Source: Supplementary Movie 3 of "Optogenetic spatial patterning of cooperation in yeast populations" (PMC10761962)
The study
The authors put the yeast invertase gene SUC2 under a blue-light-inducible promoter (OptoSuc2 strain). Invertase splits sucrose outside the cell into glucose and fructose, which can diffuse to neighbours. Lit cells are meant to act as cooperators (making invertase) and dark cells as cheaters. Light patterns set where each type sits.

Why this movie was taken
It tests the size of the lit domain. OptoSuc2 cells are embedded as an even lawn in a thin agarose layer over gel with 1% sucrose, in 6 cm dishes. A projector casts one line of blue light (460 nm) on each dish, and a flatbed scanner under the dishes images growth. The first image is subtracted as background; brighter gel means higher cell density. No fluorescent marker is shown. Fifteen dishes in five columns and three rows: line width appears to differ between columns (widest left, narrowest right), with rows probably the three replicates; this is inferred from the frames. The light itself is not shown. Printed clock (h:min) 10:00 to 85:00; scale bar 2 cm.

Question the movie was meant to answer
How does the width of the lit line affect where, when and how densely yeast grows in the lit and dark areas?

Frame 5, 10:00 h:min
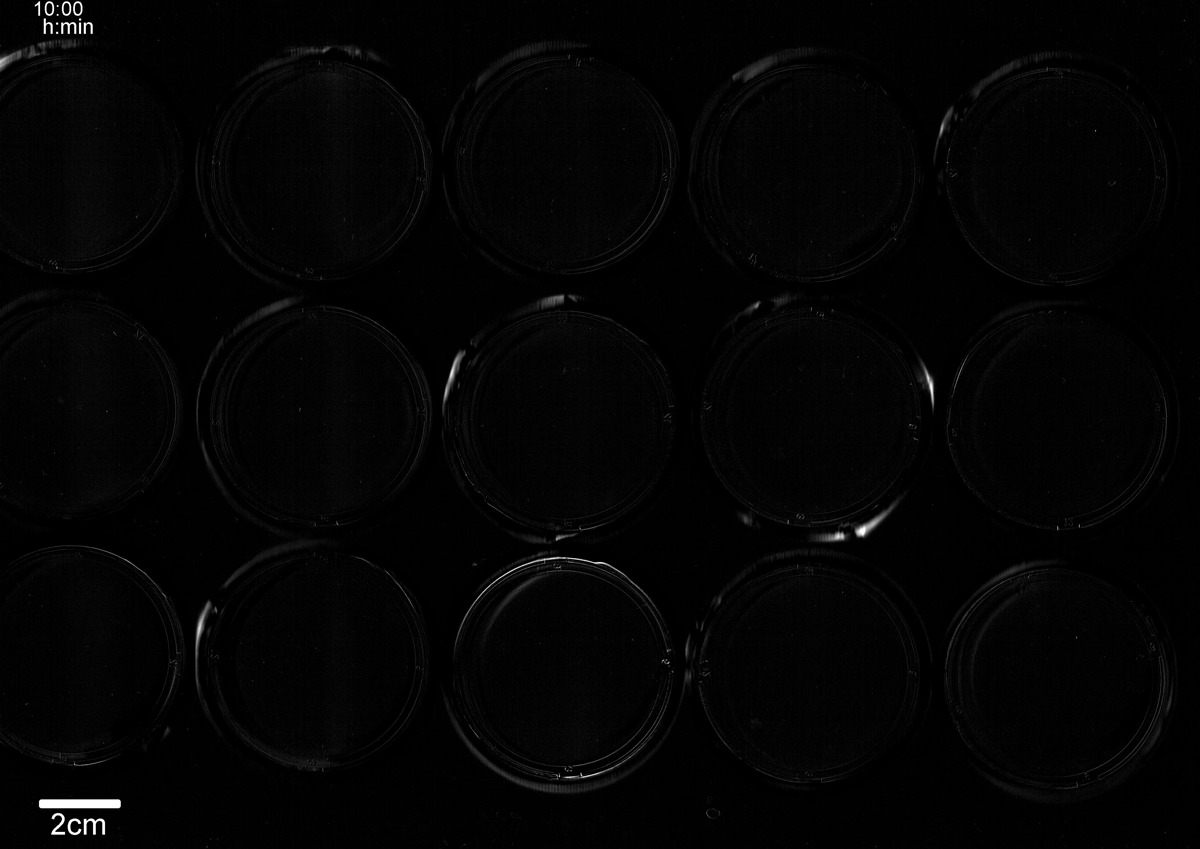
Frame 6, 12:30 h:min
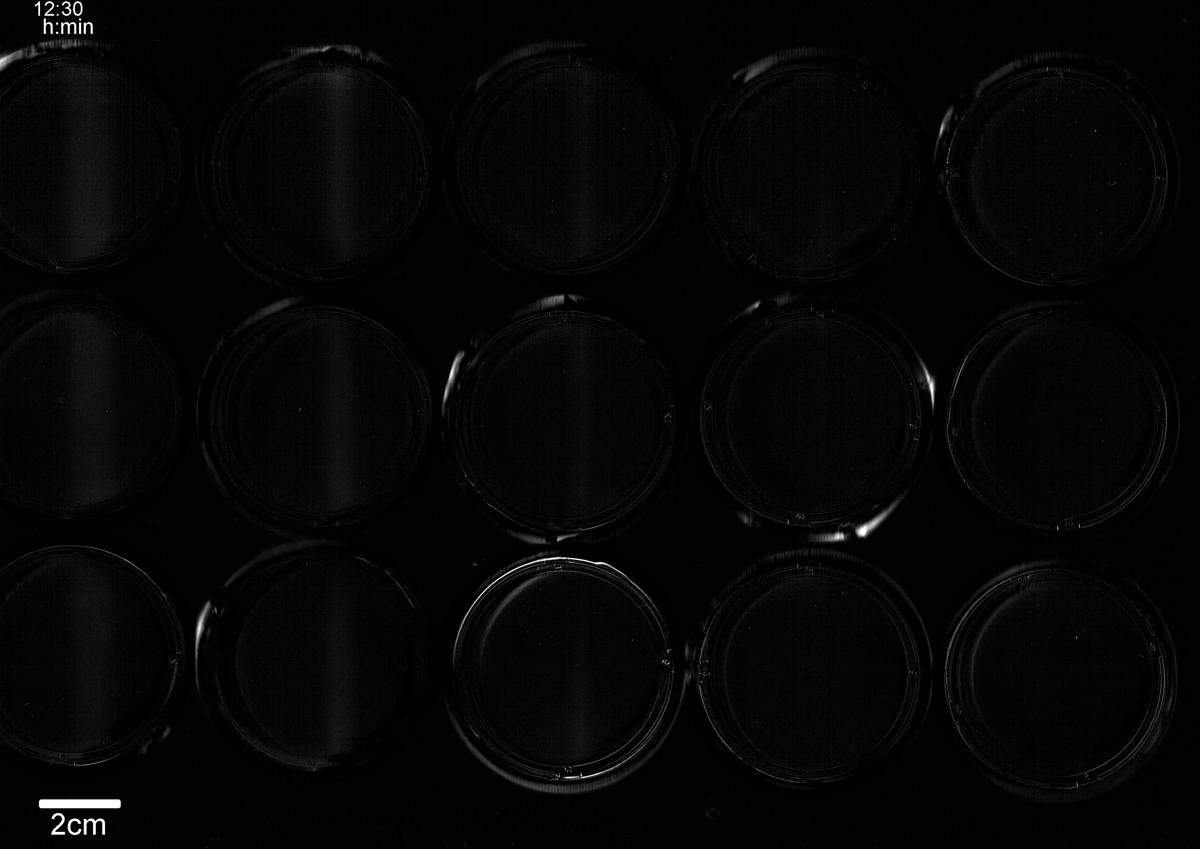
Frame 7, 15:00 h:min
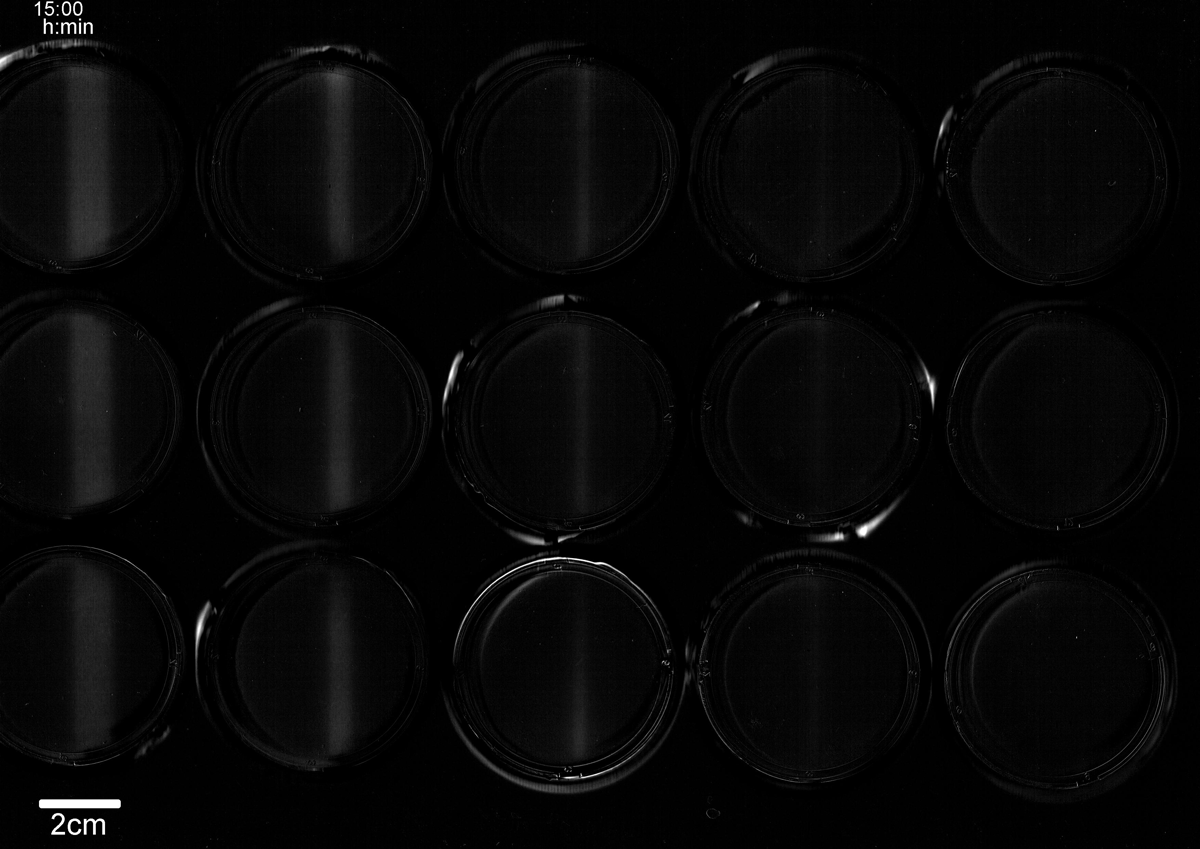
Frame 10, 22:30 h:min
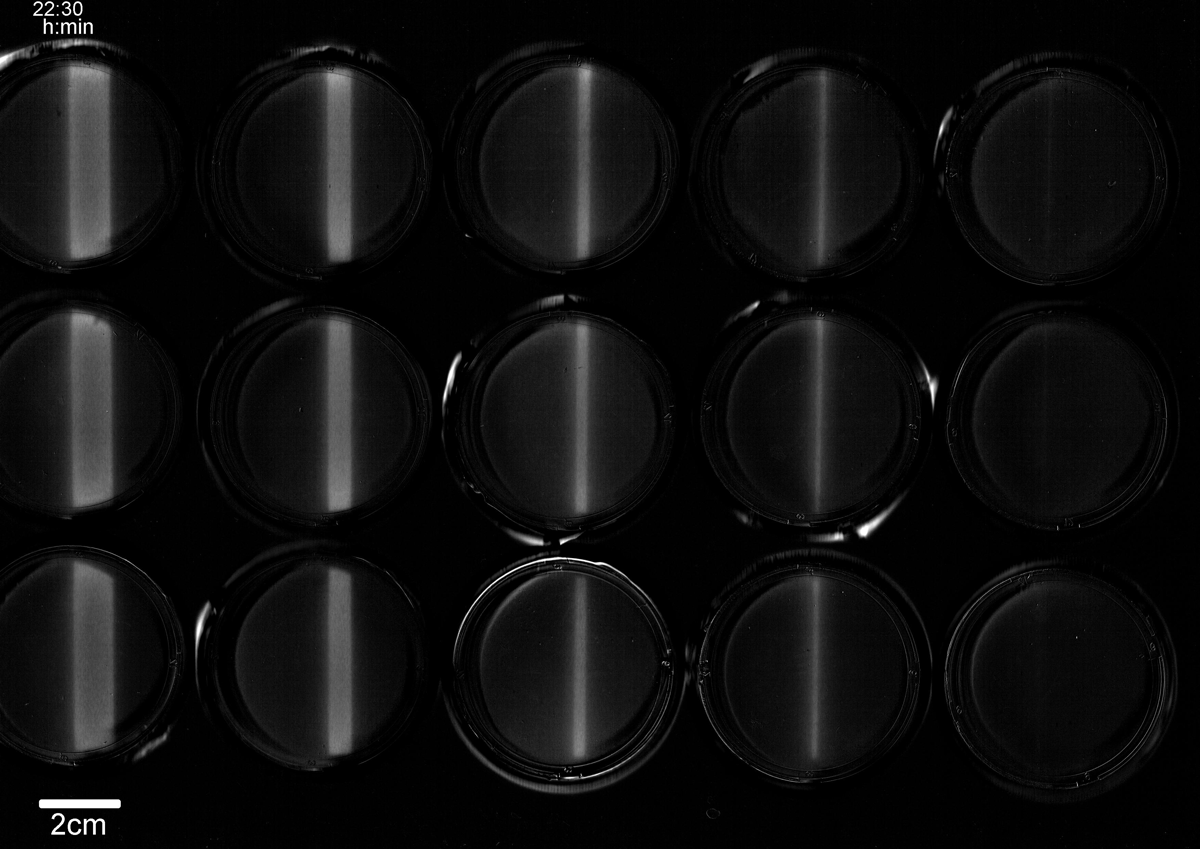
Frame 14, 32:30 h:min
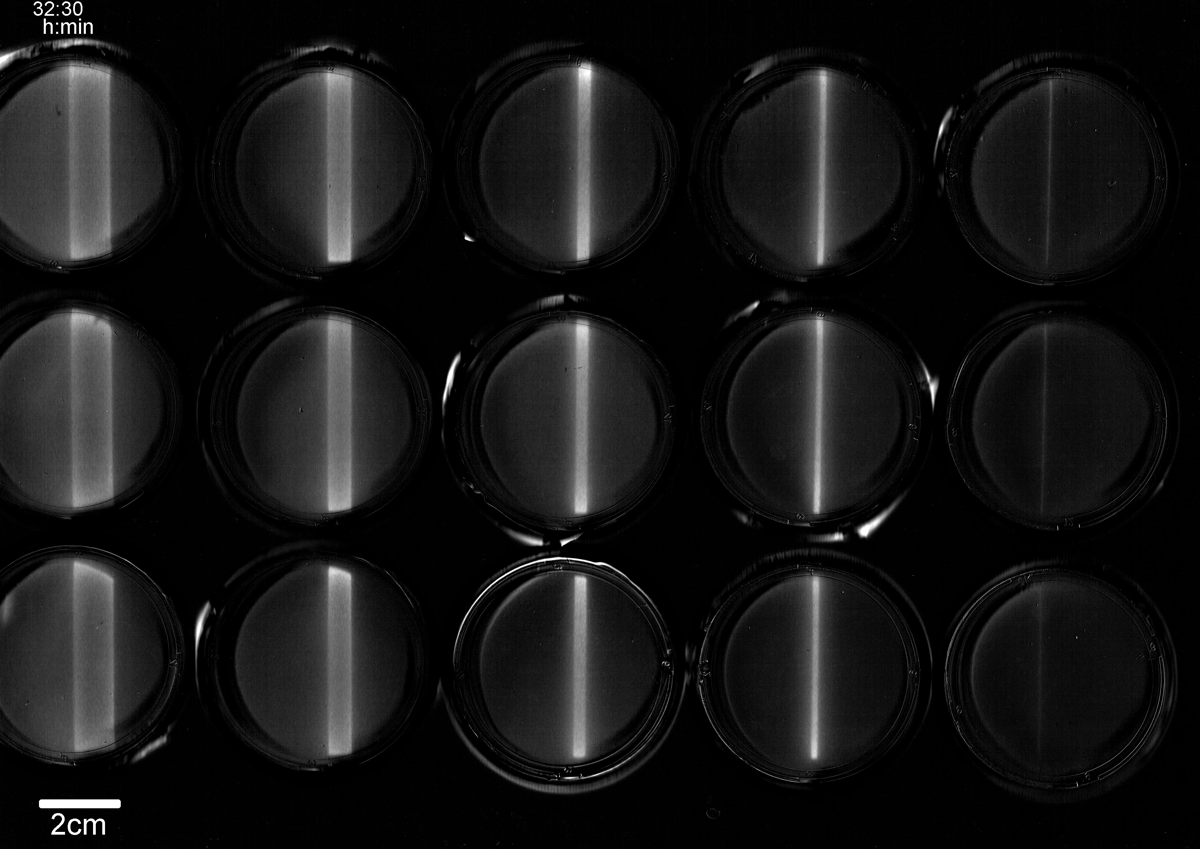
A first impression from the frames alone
Soft-edged bands turn into sharp steps at the light boundary, although the shared sugar should vary smoothly there. Seen: bands are blurred at 12:30-17:30, then the edges become crisp by about 22:30-25:00 without the band narrowing or widening, and a step remains at 85:00. Established: small sugars diffuse over millimetres in hours, so cells a fraction of a millimetre either side of the edge should meet nearly the same external hexose. Inference: lit cells probably gain something private, such as hexose captured at their own wall, or light changes their yield or light scattering. Sharing alone would not give such a step.

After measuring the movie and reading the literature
Sharing alone can sharpen a yeast light boundary
Lit yeast bands do gain a crisper edge between about 17 and 25 hours, but a simulation in which all sugar is shared also turns a smooth edge into a sharp step, so the step by itself is not evidence that lit cells keep sugar for themselves.

What is missing comes first: hexose was never measured, and no movie shows the same light on glucose gel, without SUC2 or at another seeding density. The cause of the sharp edge is therefore untested; I can test only whether private sugar is required.

The sharpening is real. All 12 edges in the two widest columns narrowed between 17.5 and 32.5 h, with median width (sigma) falling from 0.42 to 0.28 mm and from 0.56 to 0.24 mm. In the third column the median fell too, but at least one edge did not measurably narrow. Movie 4 repeats it in 6 of 6 edges between 17 and 24.5 h; Movie 2 could not be fitted. Widths before 17 h are too noisy to trust, and the final width is about one pixel. The step also does not appear suddenly: a log-intensity jump of about 0.2 exists at 15 h and grows to 0.41-0.46 by 25 h. After 22.5 h cells just outside grow faster per head than those just inside.

The claim that sharing alone cannot do this fails. The authors' equations, in which all hexose is shared, give a smooth band at 15 h and a steep, rimmed one by 20-25 h, as their Fig. 6d shows. In a re-tuned shared-only fit, hexose differs nearly two-fold across 1 mm at 17.5 h, and faster hexose diffusion weakens the step: three-fold about halves it, ten-fold nearly removes it. A natural reading, inferred, is that a thickening lawn eats hexose before it travels far; invertase itself switches within about half a millimetre. Wild-type lawns grow alike at all light doses, which opposes a direct effect of light.

Several measurements go against the model. With published parameters it under-predicts the contrast across 1 mm at every time (1.16-1.34 against 1.56-1.81) and keeps growth faster inside at 22.5-25 h, the wrong sign. Re-tuned, it still under-predicts the early jump (0.10-0.13 against 0.15-0.27), with two nuisance parameters at their limits. A private share raises the early jump, and some self-capture is established, yet it did not improve the overall fit. I put the need for it at about one in five.

The paper plots the ingredients but does not measure or name the sharpening. The nearest other study, PMC8386412, reports growth spreading beyond a lit spot, without edge kinetics.

Verdict: a real feature, repeated where measurable, and already implicit in the source model; low interest.

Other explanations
(1) Private hexose adds to sharing (about 20% that it is needed). For: the early jump and early growth-rate step (extrapolated 0.011-0.06 /h at 12.5-17.5 h) exceed shared-only predictions; the private-term fit gives early jumps 0.16-0.20, nearer the data; small self-capture is established in the literature. Against: overall fit no better (0.106 vs 0.092; 0.0772 vs 0.0767); no inside growth advantage after 22.5 h. Not excluded: searches were short and not converged.
(2) Light directly changes growth, yield or scattering (about 3%). Against: wild-type lawns give similar density curves at 0-100% light (Supp. Fig. 9). Not tested in OptoSuc2 on glucose here.
(3) Low signal, pixel size or compression as main cause (about 7%). For: early frames dim, end width about one pixel. Against: fixed optics cannot narrow an edge; 12 of 12 edges plus 6 of 6 in Movie 4 narrowed.
(4) Another depleted nutrient or other uptake kinetics missing from the model (about 5%); could explain the model's misfits; untested.
Sucrose influx feeding the rim is in the paper and part of the best explanation.

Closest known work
Nearest: PMC10761962 (source, opened): same dishes; its model already yields the sharpening. Left as new: only the measured edge width and jump over time, and the early excess over shared-only prediction. PMC8386412 (Moreno Morales 2021, passages opened): light-controlled SUC2 lawn, 6 mm lit spot; growth mostly inside at day 4, many cheaters outside by day 7; no edge kinetics; attributes a ring to other nutrients. PMC3153487 (Koschwanez 2011, passages opened): cells capture some of their own hexose, more in clumps; no light boundary. PMC10846273 (Raj and Saini 2024, passages opened): about 1% private retention, citing earlier work; well-mixed. PMC3865686 (search listing only): theory of diffusible goods and retention. PMC3614033 (search listing only): clumping and related strategies.

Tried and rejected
Private hexose as a necessity: rejected by shared-only simulation. Light effect on growth: opposed by the wild-type light series. Clipping: none in mean profiles of the wide columns. Background offset: growth-rate differences keep their sign after subtracting frames 2-3. Narrow-stripe contrast in Movie 4: log peak/trough persists at 0.30-0.38 (second column) and about 0.1 (first), inconclusive because pixel sampling and blur matter and the first column's period was not reliably found. Movie 2 edge fit failed. At otherwise published parameters, private couplings of 10^11-10^15 gave jumps of 0.17-0.29 down to about 0; I judged these unphysically large and did not use them as evidence.

